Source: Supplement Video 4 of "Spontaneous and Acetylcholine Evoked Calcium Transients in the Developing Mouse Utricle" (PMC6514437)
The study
The authors image calcium in utricles (a vestibular sensory organ) excised from mice of different ages, from birth to adulthood. The epithelium contains sensory hair cells, supporting cells and nerve endings. The mice are Gad2-G5-tdT: Gad2-Cre drives the calcium indicator GCaMP5G (G5) and tdTomato in a subset of cells.

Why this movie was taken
It goes with the postnatal day 3 (P3) figure, as another tissue in the same format as Supplement Video 2. Age is inferred from that figure; no drug is mentioned. Single swept-field confocal plane, live tissue, 60x objective. Blue: resting G5 fluorescence (pixel-by-pixel minimum over the sequence); the authors use high resting signal plus cell shape to recognise type I hair cells. Green: G5 ΔF/F, reporting changes in intracellular calcium. tdTomato is not shown. Methods give about 10 frames per second; the printed clock runs 0 to 70 s. Axes in µm.

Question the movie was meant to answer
Does calcium change over time in this tissue without an applied stimulus, and if so, where, in which cells, and with what timing?

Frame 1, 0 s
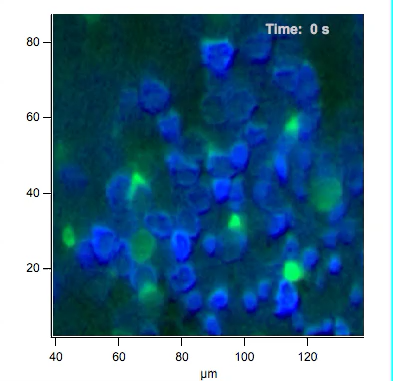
The mouse utricle senses gravity and linear acceleration. Its hair cells convert bundle deflection into receptor current, and calcium entering through basolateral channels triggers transmitter release onto vestibular afferents. Type I hair cells acquire calyx endings, type II hair cells receive bouton endings, and supporting cells fill the spaces between them and buffer ions. At P3 this circuit is still being assembled. In the developing cochlea, spontaneous calcium activity helps mature the circuit, and this experiment asks whether vestibular cells also signal without a stimulus. Only Gad2-Cre-expressing cells can report.

At the start, calcium is raised in a scattered minority of cells, while most labelled cells, including many with high resting G5 that may be type I hair cells, show little ΔF/F. The strongest signals are small, compact profiles. One is wedge-shaped, with a thin extension squeezed between two rounded, hair-cell-like bodies, a shape that fits a supporting cell, though a nerve process is possible. Two larger rounded profiles show weaker, more uniform elevations and could be hair cells or supporting cell bodies cut at another level. The active cells lie apart, with no continuous wavefront joining them, so the cells may be signalling independently. A single frame cannot distinguish brief transients from sustained elevation, since these rises began before recording.

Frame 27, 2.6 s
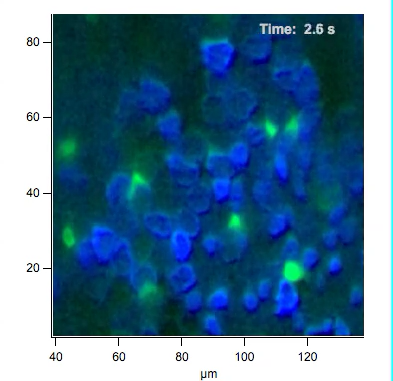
The P3 epithelium keeps changing its calcium without an applied stimulus, and on at least two timescales. The two large rounded cells are clearing calcium: one fades almost to background within about 1.5 s, while the other declines more gradually and is faint by 2.6 s. Both were therefore in transients, probably ended as entry or store release stopped and pumps and mitochondria removed calcium. Their low resting G5 argues against type I identity, leaving type II or immature hair cells, or supporting cells.

Meanwhile two compact profiles switch on. One, a few micrometres from an already active profile, rises between 0.4 and 0.8 s and stays high; another, far away at the edge of the field, climbs over about a second. No front links them, which supports local triggering, though the close pair could share a signal or belong to one cell. The wedge-shaped profile and the brightest compact ones hold steady, suggesting prolonged release or slow clearance, as is common in non-sensory cells elsewhere.

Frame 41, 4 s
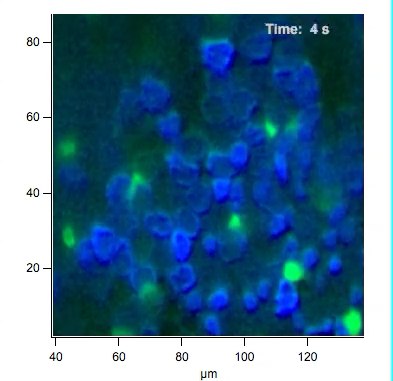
Activity keeps recruiting new cells, and one earlier cell fires again, while other transients wind down. The large rounded cell that was fading at 2.6 s turns round and peaks again near 3.4 s, more weakly than before. It can therefore repeat within about 3 s without first recovering fully. A cell at the field edge, quiet at 2.8 s, shows a faint calcium rise at 3.2 s and becomes one of the brightest by 4 s. A climb lasting most of a second is slower than expected for a single brief calcium spike, even allowing for GCaMP5G kinetics. It would fit IP3-driven store release in a supporting cell, or summed spikes in an immature hair cell; its low resting G5 makes type I identity less likely. A second, weaker rise appears far away along the same edge. No wave reaches either cell within the field, though input from outside cannot be excluded.

In the close pair, one profile fades markedly while its partner stays high, so they are probably separate cells, or compartments that clear calcium independently. The wedge-shaped profile, steady earlier, is now dimming: its signal was a slow transient lasting seconds, not a fixed elevation. The other compact profiles remain raised.

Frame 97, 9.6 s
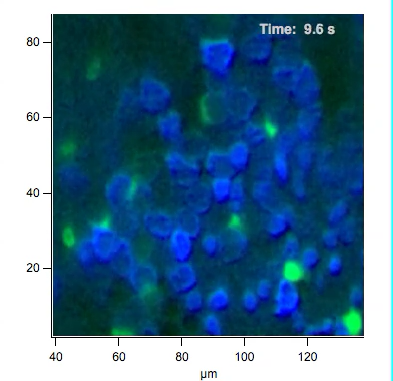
Many profiles are in slow recovery, while a few cells signal again and new sites are recruited late in the interval. The wedge-shaped profile clears calcium over more than 5 s, and its wide end fades before the thin extension between the two rounded bodies. That could mean slower clearance or continued entry in the thin part. The weaker partner of the close pair nears background by about 5.5 s. One bright compact profile loses about a quarter of its signal by 9.6 s; the two brightest, including the edge cell that switched on by 4 s, sit at the display's ceiling, so any small decline in them is hidden. That edge cell's long plateau still favours sustained release or entry over a brief spike burst. Far along the same edge, the weaker site dips and peaks again near 7.8 s, and the large rounded cell that had cleared first shows a small rise near 7 s.

By 8.8 s a small cap against a high-resting, possibly type I cell lights up. By 9.6 s two more sites follow: a faint oval and, some 35 µm away, a crescent hugging a low-resting rounded cell. The cap and crescent look like supporting cells wrapping hair cells, though an afferent ending or a thin rim of the cell itself is possible. No front links the sites, so their close timing may be chance.

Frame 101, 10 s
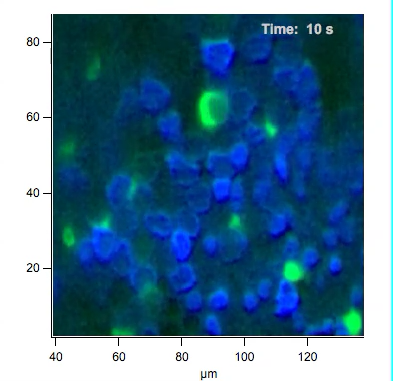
A single cell is now in the rising phase of a large calcium transient. The crescent, weak at 9.6 s, is bright by 9.8 s and brighter still at 10 s, when it has thickened and extended around both ends of the rounded body. The body's centre also rises, but less and evenly. Rim and centre brightening together make one cell more likely than my earlier picture of a supporting cell wrapping another: the crescent is probably the cell's own cytoplasm, and the dimmer centre its nucleus, though a surrounding process is not excluded. The persistent asymmetry could reflect calcium entry or store release concentrated on one side, or simply an off-centre nucleus. Tissue movement is unlikely, since neighbouring cells show no matching edge change.

The low resting G5 argues against a type I hair cell, leaving an immature or type II hair cell, or a supporting cell. The rounded cell alongside stays quiet, so the signal has not spread there by 10 s. Elsewhere, active profiles hold nearly steady.

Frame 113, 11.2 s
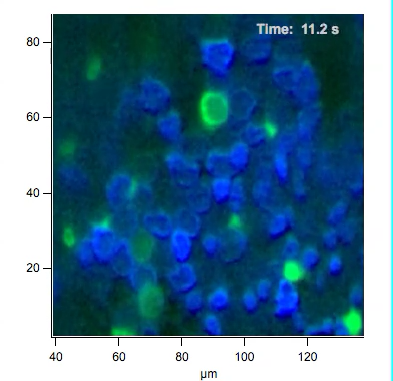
The calcium rise in the crescent cell has crossed the whole cell, and recovery is starting. From 10 to about 10.6 s the bright rim closes around the far side while the centre brightens; by 11.2 s the rim has dimmed and thinned, but the centre has held most of its gain. This order supports a single cell in which cytoplasmic calcium rises from one side and equilibrates more slowly into a nucleus, which then also clears later. The half-maximal rise takes only about 0.3 s to pass from the near rim to the far rim, roughly 8 µm, so the signal travels at nearly 30 µm/s. That is close to the 25 µm/s reported for store-release waves inside neonatal inner-ear supporting cells (PMC8455828), though local entry plus diffusion could do the same. The adjoining rounded cell remains quiet, so this transient stays within its own cell.

From about 10.4 s two other cells, some 18 µm apart, brighten together. One is the diamond-shaped cell that was raised at the start and cleared within about 2 s, so it too can fire again. The other is a rounded cell that already carried a fading patch of calcium. An active profile at the field edge nearby steps up at the same moment. Their shared onset suggests a paracrine or gap-junction signal, though chance is possible; no front links them. The compact profiles hold nearly steady.

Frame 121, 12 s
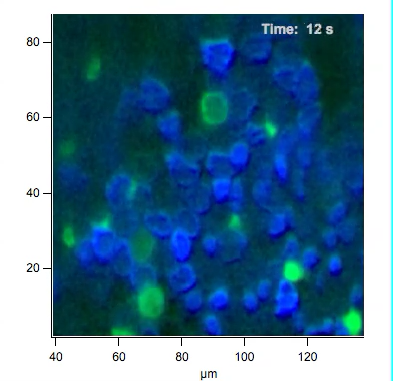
The crescent cell is now clearing calcium from both compartments, while a second cell moves from a slow rise into a steeper one. In the crescent cell the bright rim falls steadily from 11.2 to 12 s and the centre declines less, so the two approach each other. This fits pumps and mitochondria emptying the cytoplasm first while a probable nucleus drains back into it. The fall lasts more than a second, longer than GCaMP5G's own decay is likely to explain alone. The adjoining rounded cell is still quiet.

Of the two cells that began brightening together, the rounded one climbs without pause from 11.2 s and accelerates after 11.6 s, filling evenly by 12 s. Its diamond-shaped partner pauses until 11.8 s and then also rises, but remains much weaker. Their parallel course is compatible with a common trigger and unequal responses, and does not by itself show that calcium passes between them. The late acceleration suggests a slow build-up reaching a threshold for store release or calcium entry. The compact profiles hold their calcium nearly unchanged.

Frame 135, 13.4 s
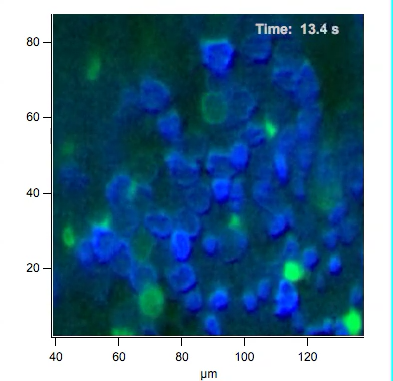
Three cells are now clearing calcium together, while a cell far from them begins to fire again. The crescent cell falls to a faint, nearly even signal, with its rim only slightly above its centre, so cytoplasm and probable nucleus are converging towards rest about 3 s after the peak. In the pair that had been brightening, both cells peak at the same moment, about 12.4 s, and then decline. The diamond-shaped cell is almost at background by 13.4 s, while the rounded one loses only part of its larger rise. Their matching onset and turning point favour a shared trigger with unequal responses, though chance remains possible.

From about 12 s a hazy rise appears on the opposite side of the field and strengthens by 13.4 s. It lies in the same large, low-resting cell that was raised at the start and peaked again near 3.4 s, so that cell signals repeatedly. Its soft outline suggests a body lying partly outside the focal plane, possibly a supporting cell. No front leads to it. The compact profiles barely change over this short interval, so their calcium is still sustained.

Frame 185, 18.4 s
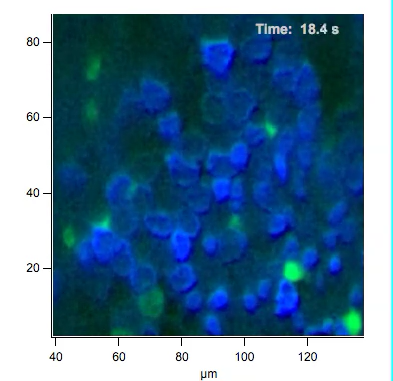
One cell now fires a second calcium transient before its first has cleared. The rounded cell of the pair dims by 14.6 s, rises again from about 15 s, peaks near 16.6 s and falls through 18.4 s, so its peaks lie roughly 4 s apart. Its diamond-shaped neighbour simply returns to background without a second rise, so any shared trigger did not drive the repeat. Seconds-long repetition fits cycles of IP3-driven store release and refilling, probably in a supporting cell, although slow bursts of calcium entry in an immature hair cell could look similar. The active profile at the nearby field edge is low when this cell peaks, then rises to its own peak near 17.8 s, about a second later. It therefore keeps signalling, but not in step with every rise of the repeating cell.

The crescent cell drains to rest by about 16 s, giving a transient of some 6 s. The hazy cell across the field peaks near 15.2 s and is almost gone by 17 s; a narrow haze about 15 µm away rises with it, perhaps a process of the same cell or a neighbour. By 18.4 s a faint oval appears about 11 µm from a persistently active profile, which stays steady. The two brightest compact profiles still hold raised calcium, while another has lost about half its signal.

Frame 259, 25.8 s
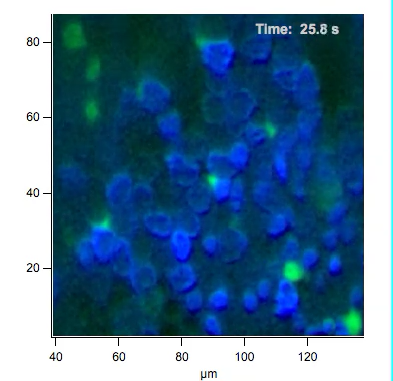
The repeating cell fires a third calcium transient: it falls almost to background by 20 s, climbs from about 20.8 s, is bright from 22 to 23.2 s, then clears by 25.8 s. Its peaks are now roughly 4 and then 6 s apart, which supports slow store release and refilling, though slow bursts of calcium entry remain possible. The edge profile nearby begins to rise slightly earlier, is bright by 22 s, and dims first. Calcium also rises faintly between them, so the two may share a gap-junction or paracrine signal, although out-of-focus light from the repeating cell could add to that faint rise.

Between about 22.8 and 24.4 s four sites in separate places switch on. Small caps light up against two high-resting, possibly type I cells, a weaker rim appears on a third, and a low-resting rounded cell brightens last. The hair cell bodies stay quiet, so supporting cells or nerve endings touching them are likelier sources. The sites lie tens of micrometres apart with no front between them, so the cluster could reflect a diffuse signal or chance. Other bright cells show no edge change, which argues against tissue movement. By 25.8 s the large hazy cell is also rising again. The two brightest compact profiles remain raised, but two others have nearly cleared.

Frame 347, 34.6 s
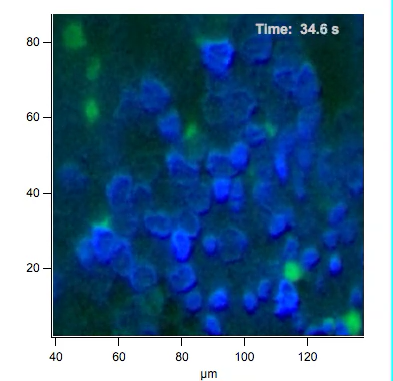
The repeating cell fires a fourth calcium transient, and two edge profiles signal around it in sequence. A small profile at the field edge, not active before, rises first, by about 29.4 s, and clears by 32 s. The repeating cell follows about half a second later, is bright from 30.2 to 31.8 s, then clears to a faint signal by 34.6 s. The earlier edge neighbour, about 6 µm from the new profile, is quiet at 30.2 s, climbs from about 30.6 s and peaks last, near 33 s. The three may be coupled, but the neighbour rose before the repeating cell last time and after it now, so no fixed leader drives the group. This peak follows the third by about 8 s, so the interval has lengthened, perhaps because stores refill more slowly or the drive is weakening.

Far across the field, the large hazy cell peaks near 28.4 s, dips, and rises more weakly around 31.4 s. It had already fired several times, so repetition is not unique to the first group. One cap on a possible type I cell clears by about 30 s, while others persist: these contacts also differ in duration. A new compact site builds from 31.6 to 33.2 s. The two brightest compact profiles dim but remain raised, whereas another that was among the brightest at the start has cleared by about 30 s.

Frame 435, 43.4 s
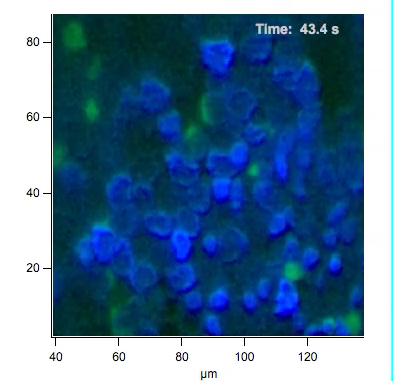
A narrow profile near the repeating cell fires a slow calcium transient that spreads along its length. One end is bright by 37.6 s, and a second strip about 11 µm away follows about a second later, with a weaker rise between them. Both strips hold through 40.4 s and have mostly cleared by 43.4 s. The tapered, low-resting shape squeezed between cells suggests a supporting cell with regenerative store release, though two neighbours or nerve processes are possible. The repeating cell rises weakly around 38.4 s, about 7 s after its last peak, so coupling may continue with a smaller response.

The compact site near the centre is bright by 36 s and stays raised. One cap on a possible type I cell dwindles between 36 and about 41 s, another is still partly raised at 42 s as it fades, and the brightest compact profiles decline.

At 43.4 s a crescent appears on one side of a low-resting rounded cell, apparently the earlier crescent cell beginning again. That would favour a fixed initiation site. Another rise begins at the opposite field edge.

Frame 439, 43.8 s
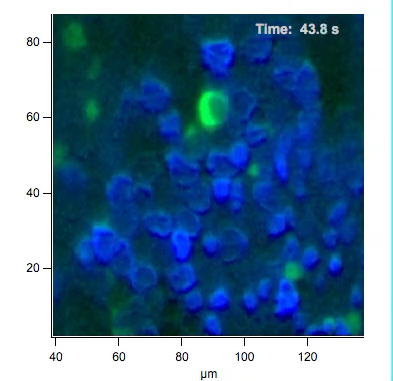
The crescent cell is firing a second large calcium transient, about 34 s after its first, so it can recover fully and repeat without an applied stimulus. The faint crescent brightens sharply by 43.6 s. By 43.8 s it has thickened and curved around both ends of the cell, while the centre rises less and the far rim remains weaker.

The sequence closely matches the first transient, including its pace, which points to a stable feature of this cell. That could be a fixed cluster of calcium channels or release sites on one side, or simply a nucleus lying off-centre in the cytoplasm. The sub-second spread around the rim fits regenerative store release, but rapid entry through voltage-gated channels in an immature hair cell is also plausible.

The adjoining rounded cell again stays quiet. A small profile on the crescent side was already active and begins to brighten at nearly the same moment, from about 43 s. It could have given or shared the trigger, but the two onsets are too close to order, and nothing shows a signal passing between them.

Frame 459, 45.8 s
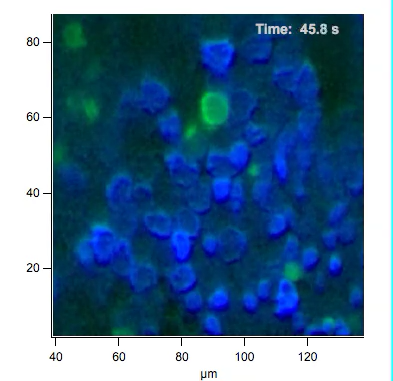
The crescent cell completes its second transient much as it did the first: calcium crosses the cell, then clears from the rim while the centre lags. From 43.8 to 44.4 s the bright rim closes around the far side and the centre brightens. The rim then dims and thins from about 44.8 s, while the centre keeps much of its gain, so the contrast between them is small by 45.8 s. The repeat supports cytoplasm exchanging slowly with a probable nucleus. It does not separate store release from local calcium entry, since either would follow the same geometry.

The small profile beside the crescent side keeps brightening until about 45 s, roughly a second after the crescent cell peaks, and then holds. Its rise began with the crescent cell's but climbed more slowly, which fits a shared trigger or a signal passing either way. The adjoining rounded cell remains quiet, so any spread is selective.

At one field edge, a recent rise fades by 45.8 s. The edge cell that had stayed raised since 4 s now drops quickly towards background, so even the sustained elevations end. Other compact profiles stay raised.

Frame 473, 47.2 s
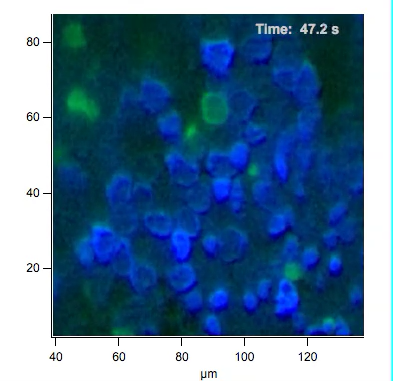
Calcium now rises beside an already active profile, about 40 µm from the crescent cell. At 45.8 s one small profile is clearly raised, and the area about 5 µm to its side is only faintly so. That area climbs from about 46 s, matches its partner by 46.4 s and is brighter by 46.8 s, so the two form a continuous two-lobed shape. The first lobe holds its calcium, dipping only slightly. This order suggests spread within one irregular, low-resting cell, probably a supporting cell with store release recruited next door, or a handoff between two coupled cells. Because the second lobe was already faintly raised, independent firing remains possible.

The crescent cell keeps draining: rim and centre are both faint by 47.2 s, with the rim slightly brighter, nearly 3 s after the peak. That matches the first transient, so clearance is also reproducible in this cell. The small profile beside it stays raised as the larger cell recovers, so its calcium is controlled separately. The adjoining rounded cell remains quiet.

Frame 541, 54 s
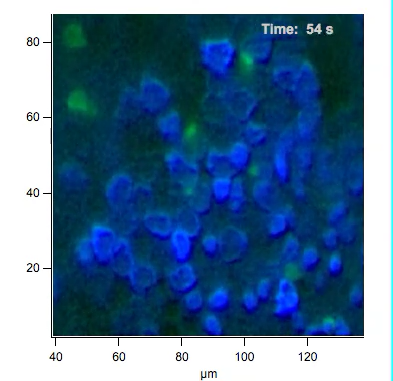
The crescent cell returns to rest by about 50.6 s, so its second transient, like its first, lasted some 6 to 7 s, while calcium signalling shifts to small profiles squeezed between cells. A tapered profile between a high-resting, possibly type I cell and its neighbour switches on by 48.4 s and stays bright through 54 s. Both bodies remain quiet, so a supporting cell with sustained store release or entry is likely, though a nerve ending is possible.

The small profile beside the crescent cell also stays raised, with a faint haze next to it. From about 50.4 s a weak spot lights up some 18 µm further on, past a quiet cell body, and is only slightly weaker at 54 s. This could be slow spread through a thin process or coupled cells, but no signal joins them, so independent firing is as likely. In contrast, a narrow profile elsewhere peaks near 49 s and clears within about 2 s.

In the two-lobed shape, the earlier lobe, active since about 18 s, fades first, while the lobe that joined it near 46 s is the brighter through 54 s. The lobes therefore clear calcium independently, whether or not they share a cell.

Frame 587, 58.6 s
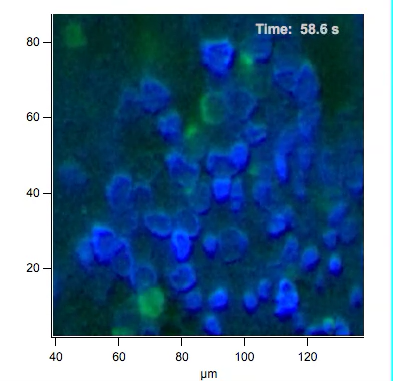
The crescent cell is starting a third calcium transient, about 15 s after the second began, compared with 34 s between the first two. It is quiet at 57.8 s; by 58.6 s its rim is raised on the same side as before, with a weaker centre, while the adjoining rounded cell stays quiet. This rise reaches only about a quarter of the earlier size on that side. The irregular interval argues against a fixed pacemaker, and the smaller response may mean that its stores had not refilled or that the drive was weaker. The repeated asymmetry again fits localised entry or release, or an off-centre nucleus. The small profile beside it was steadily raised beforehand, so it gave no visible trigger.

Next to the tapered profile, a rounded area rises from 54.8 s, peaks near 55.6 s and largely clears by 57.8 s, while the profile stays bright. This could be spread into a coupled cell or into the same cell's body. Far away, the large hazy cell fires again, peaking near 56.3 s, probably by chance so close in time.

The repeating cell, quiet since its weak rise near 38 s, steps up at about 55.6 s, holds, then rises steeply by 58.6 s as its edge neighbour brightens, consistent with a slow build-up to threshold and coupling. The two-lobed shape recovers.

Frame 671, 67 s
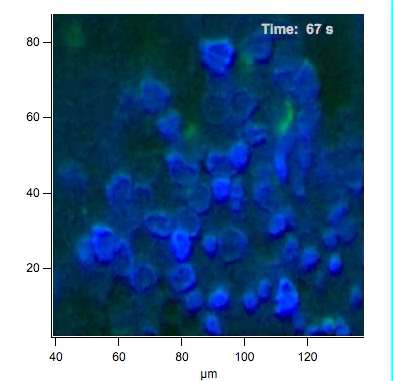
Calcium signalling shifts to a sequence of sites along a high-resting, elongated cell. A spot beside one end is bright by 60 s and 61.4 s. A crescent about 17 µm further on then lights up, from its near end first, and is bright by 62.8 s while the spot fades; the crescent lasts to 67 s. It occupies nearly the same place as a profile of the close pair that was active at the start, so that site has fired again after about a minute. The order would correspond to roughly 7 µm/s through a supporting cell process or coupled cells, but the stretch between the two sites stays flat, so independent firing or a route outside this plane is as likely. A nerve ending remains possible.

The crescent cell's third rise is nearly gone by 60 s, so it was brief as well as small rather than a full 6 to 7 s transient. Its response can therefore vary in size and duration while starting on the same side.

The repeating cell and its edge neighbour stay raised at 60 s; the cell clears by 62.8 s. The rim beside a possible type I cell, last active near 24 to 28 s, lights up again from about 60.4 s and fades by 67 s. At 63.2 s another low-resting rounded cell fires briefly, brightest in a cap on one side, and falls to half within about a second. That is among the fastest transients here and could be a short burst of calcium entry as readily as store release. The long-active compact profiles weaken.

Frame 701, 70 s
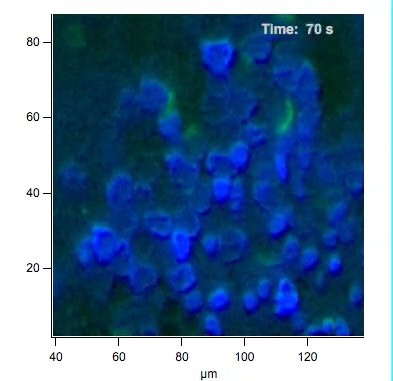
A thin profile squeezed between two high-resting, possibly type I cells fires a new calcium transient. Calcium first rises in a cap on the lower cell by 68 s. By 68.4 s the signal extends several micrometres up the flank of the upper cell, and by 70 s its lower part is dimming first. Both cell bodies stay quiet, so a supporting cell process is the likelier source, with store release spreading along it, though a nerve ending remains possible.

The crescent beside the elongated cell stays raised while thinning only slightly, so its calcium outlasts the spot that preceded it by many seconds, implying prolonged release or slow clearance. The small spot near the new profile was already active and changes little, so it is not an obvious trigger. A faint streak also builds among low-resting cells from about 68.4 s, and another site brightens at the field edge by 70 s.

The P3 epithelium therefore stays active throughout the 70 s without an applied stimulus, mainly through local, asynchronous signals, with a few apparently coupled neighbours and no tissue-wide wave in this plane.

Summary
The P3 utricle is still assembling a circuit in which hair cells convert bundle deflection into calcium-dependent transmitter release, with supporting cells between them. Over 70 s, G5-expressing cells changed calcium repeatedly without an applied stimulus. At 0 s a scattered minority was active; some compact profiles stayed raised for tens of seconds and then cleared one by one. One low-resting cell fired near 10 and 44 s, each rise starting on one side, crossing the cell in about 0.3 s at half-height (roughly 25 to 28 µm/s) and clearing over 6 to 7 s. A third rise at 58.6 s was briefer and about a quarter as large. Another cell peaked near 12, 17, 23, 31, 38 and 59 s, and a large hazy cell across the field fired at least seven times, including near 0, 15, 28 and 56 s. Caps and thin profiles lit beside high-resting, possibly type I cells whose bodies stayed quiet. Slow, seconds-long signals suggest store release in supporting cells, and the crescent cell's speed matches store-release waves reported in neonatal inner-ear supporting cells (PMC8455828). Entry into immature hair cells, or signals in nerve endings, remain possible.

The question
Partly. The movie clearly shows that calcium changes without an applied stimulus: the active sites differ at 0, 11.2, 25.8, 47.2 and 70 s. Activity is local and mostly asynchronous, with transients of about 1 to 7 s, irregular repeats, and some elevations lasting tens of seconds. No tissue-wide wave crosses this plane. Active sites are mainly low-resting rounded cells (11.2, 56.4 s) and narrow profiles beside high-resting cells (25.8, 70 s); the high-resting bodies show no clear transients. In the same paper's P1 movie, captioned as type I hair cells, several high-resting bodies brighten as a whole, so this display can reveal such events. The companion P3 movies show similar scattered compact signals and are captioned as supporting cells. That makes supporting cells the likeliest source here, but one plane without specific markers cannot exclude type II or immature hair cells and nerve endings. Dissection or illumination could also contribute to the activity.

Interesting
1. The crescent cell began each rise on the same side. This could mean clustered release sites or channels, or only an off-centre nucleus. I am confident of the repeat, but not of the cause. Faster volumetric imaging with a nuclear label, then store depletion or calcium-channel block, would test it.

2. The repeating cell and its edge neighbour sometimes rose together, but their signals correlate only weakly and neither leads consistently: the neighbour peaked alone at 4 and 8 s, and lagged near 17 and 33 s. Gap-junction or paracrine ATP coupling is plausible, but my confidence is low, and propagation between adjacent vestibular supporting cells was not seen in a later study of the same reporter line (PMC8455828). Gap-junction blockers, purinergic antagonists and longer recordings would distinguish coupling from chance.

3. Caps and strips signalled while adjoining possible type I bodies stayed quiet. Supporting-cell processes or developing afferent endings could be signalling at these contacts; ATP evokes rises lasting over 20 s in putative calyces around such cells at P6 (PMC8455828). My confidence in their identity is low, and high resting G5 may still hide small rises in the bodies, since ΔF/F divides by baseline. Supporting-cell or afferent-specific GCaMP, with post-hoc labelling of the same cells, would test it.

